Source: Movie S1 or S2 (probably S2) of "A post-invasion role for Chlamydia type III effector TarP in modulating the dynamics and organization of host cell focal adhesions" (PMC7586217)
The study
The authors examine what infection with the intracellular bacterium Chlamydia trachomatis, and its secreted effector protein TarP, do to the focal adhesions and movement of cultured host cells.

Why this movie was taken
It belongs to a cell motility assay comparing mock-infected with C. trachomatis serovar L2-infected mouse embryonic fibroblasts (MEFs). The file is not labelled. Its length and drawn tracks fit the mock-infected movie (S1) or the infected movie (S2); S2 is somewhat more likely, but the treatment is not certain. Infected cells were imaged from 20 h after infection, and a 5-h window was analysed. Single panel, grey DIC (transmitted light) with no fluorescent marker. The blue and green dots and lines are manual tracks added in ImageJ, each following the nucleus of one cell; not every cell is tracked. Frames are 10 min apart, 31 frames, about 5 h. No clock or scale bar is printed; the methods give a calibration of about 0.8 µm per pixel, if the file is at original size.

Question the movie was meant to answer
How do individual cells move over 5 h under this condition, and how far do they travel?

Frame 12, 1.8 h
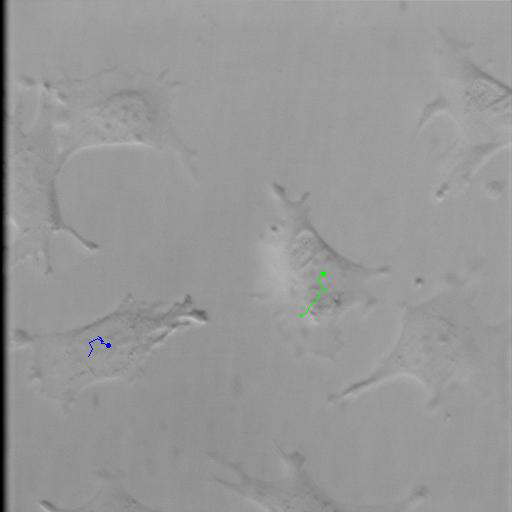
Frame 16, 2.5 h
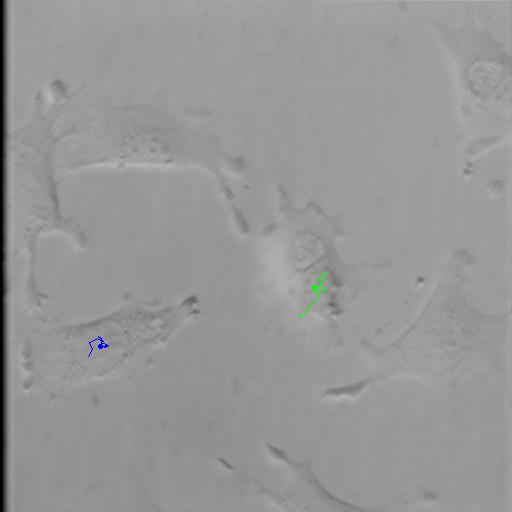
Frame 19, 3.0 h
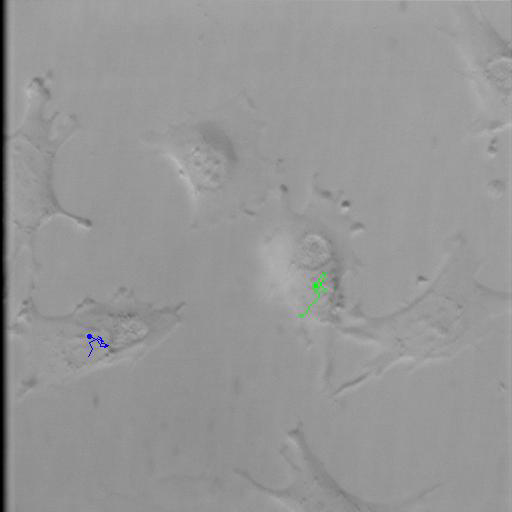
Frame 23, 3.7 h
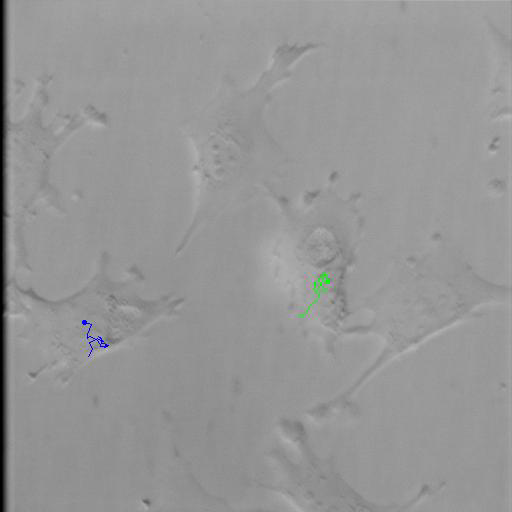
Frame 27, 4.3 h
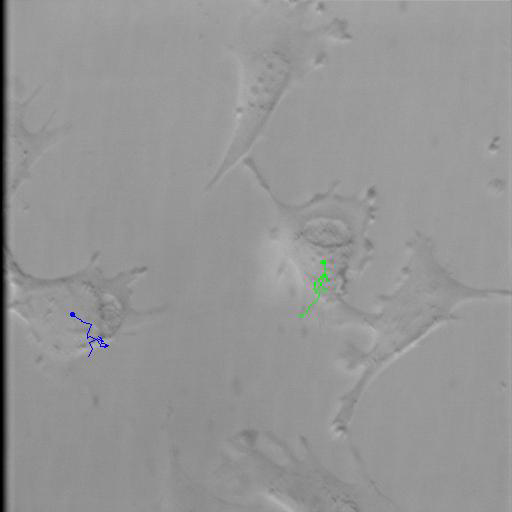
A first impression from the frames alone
The green-tracked cell's reversal and long pause coincide with a neighbour arriving in front, and its run with that neighbour leaving. Seen: the green track turns back at 2.2–2.3 h, the same interval in which the upper central cell's arm reaches its front margin; its forked front is lost by 2.5 h. The nucleus then wanders with little gain while that neighbour stays near, and runs from about 4.2 h as the neighbour moves off. The notes report these separately. Established: fibroblasts often show contact inhibition of locomotion. Inference: contact from the front may have caused the reversal and part of the slow pace, so this cell's low displacement need not reflect infection alone. This matters because few cells are tracked per movie.

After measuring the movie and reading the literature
Infected cell stalls when a neighbour touches it
One Chlamydia-infected fibroblast turns back as a neighbouring cell's arm touches its front and moves on about when that neighbour leaves, but this is one event in one cell, the timing test is not significant, and an uninfected cell paused for over an hour with nothing visibly touching it.

The test a causal claim needs, contact scored over many cells in both conditions, cannot be run on these files. The timing test that could be run came out non-significant. What follows is one event in one of two tracked infected cells.

A fibroblast meeting another often retracts and turns. Does one such meeting explain a turn and a two-hour stall here? The movie is S2, the infected condition: its two tracks end where two dots lie in the 'Infected' panel of Fig. 8A, and the sister file matches the mock panel.

The coincidence is real. The upper neighbour's arm is absent from the green cell's front at frame 13, overlaps it at 14 and touches at 15. The dot moves back about 18 µm over those steps, gains nothing net by frame 26, then advances about 29 µm by frame 31.

Several details differ from the first account. Beside the dot lies a granular body, perhaps a chlamydial inclusion (inference), which shifts only about 6 px while the dot drops about 20, and then creeps forward during the stall. Much of the reversal may be rearrangement inside the cell or clicking error as a side arm collapses. Contact is intermittent, and later it is the green cell's own process that reaches the neighbour. The front persists and broadens. The run starts while that process still touches and while another cell slides under the rear. Path speed is unchanged (0.47 against 0.50 µm/min). Directional gain is lower in contact, but shifting the labels gives p=0.13 or 0.17; under strict scoring, speed is higher in contact.

The mock movie cuts both ways. One separation is followed by fast runs in both cells involved, which favours a contact effect. Yet one of those cells later pauses for 1.2 h with 3.3 µm net movement and no visible touch. The other infected cell's three reversals do not help: one has a neighbour's arm nearby, and in two the cell meets the image edge. Both LDVBD cells look nearly still without a colliding neighbour (sampled frames).

The paper plots about nine cells per group; no contact scoring was found in the passages read or in Figs 8 and S5. That contacts lower fibroblast velocity goes back to Abercrombie. Contact probably helped trigger the turn (about 0.5) but probably does not account for most of the stall (about 0.2). This is a fair caution about the assay, not a new finding.

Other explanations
1. Dot moved by shape change or hand-clicking. For: dot drops about 20 px, body about 6 px; the body rounds up and the dot goes from beside it to beneath it; the overlay hides the spot. Against: the shape change itself starts at contact. About 0.5 as main source of the drawn reversal's size (can coexist with contact).

2. Spontaneous pausing and turning. For: the mock green cell moves 3.3 µm net over f13-20 (1.2 h) with no touching neighbour visible. Weak support: the infected blue cell has three sharp dot reversals, but on closer viewing none is cleanly contact-free. At f5 a neighbour's arm is close above (nearly touching at f6); at f12 and f27 no touch is visible, but the cell's left end meets the image edge. Steps of 4 px or so may also be click noise. About 0.4 for the long stall.

3. Infection/TarP adhesion stabilisation. For: both tracked infected cells are slow (0.50 and 0.43 µm/min); both isolated LDVBD cells in S4 look nearly still (sampled). Against: does not explain the timing. About 0.35 as main cause of low displacement.

4. Late run triggered from the rear by the lower-right cell (f19-31). About 0.25; not separable here.

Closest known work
PMC4761371 (opened, passages; nearest known): review stating that Abercrombie's chick heart fibroblasts had mean velocity inversely proportional to contacts, and that type I collisions give ruffle paralysis, front contraction and repolarisation. Same: fibroblast, loss of progress on contact, separation. Differs: not infected. What is left as new is only one possible instance in an infected cell.
PMC7586217 (source, opened): reports the infected slowdown, attributes it to TarP/focal adhesions; contacts not treated.
PMC5988567, PMC3773336 (abstract openings only): collision responses in neural crest and on micropatterns.
PMC6392322 (abstract opening only): mouse fibroblast motility tested against run-and-tumble and heterogeneous-speed models; relevant to spontaneous variation.
No paper on contact inhibition in Chlamydia-infected fibroblasts was found in the searches made.

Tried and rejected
Stage drift: rejected. The first dot detector failed on overlapping track lines and was replaced by a path-optimised one checked by eye; the mock red track is valid only to f15. Template tracking of the granular body slipped before f15 and was replaced by hand-marked centres; neighbour tracking is unreliable after f27. A fixed overlay offset was rejected because the dot-body offset changes. The blue cell's reversals as contact-free counterexamples: withdrawn after close viewing (0 of 3 clean). Granular body: inclusion favoured over nucleus from texture against the neighbour's nucleus and a smooth round area near the dot at f28-31, not proven. Contact scores were by eye, one scorer, not blind.

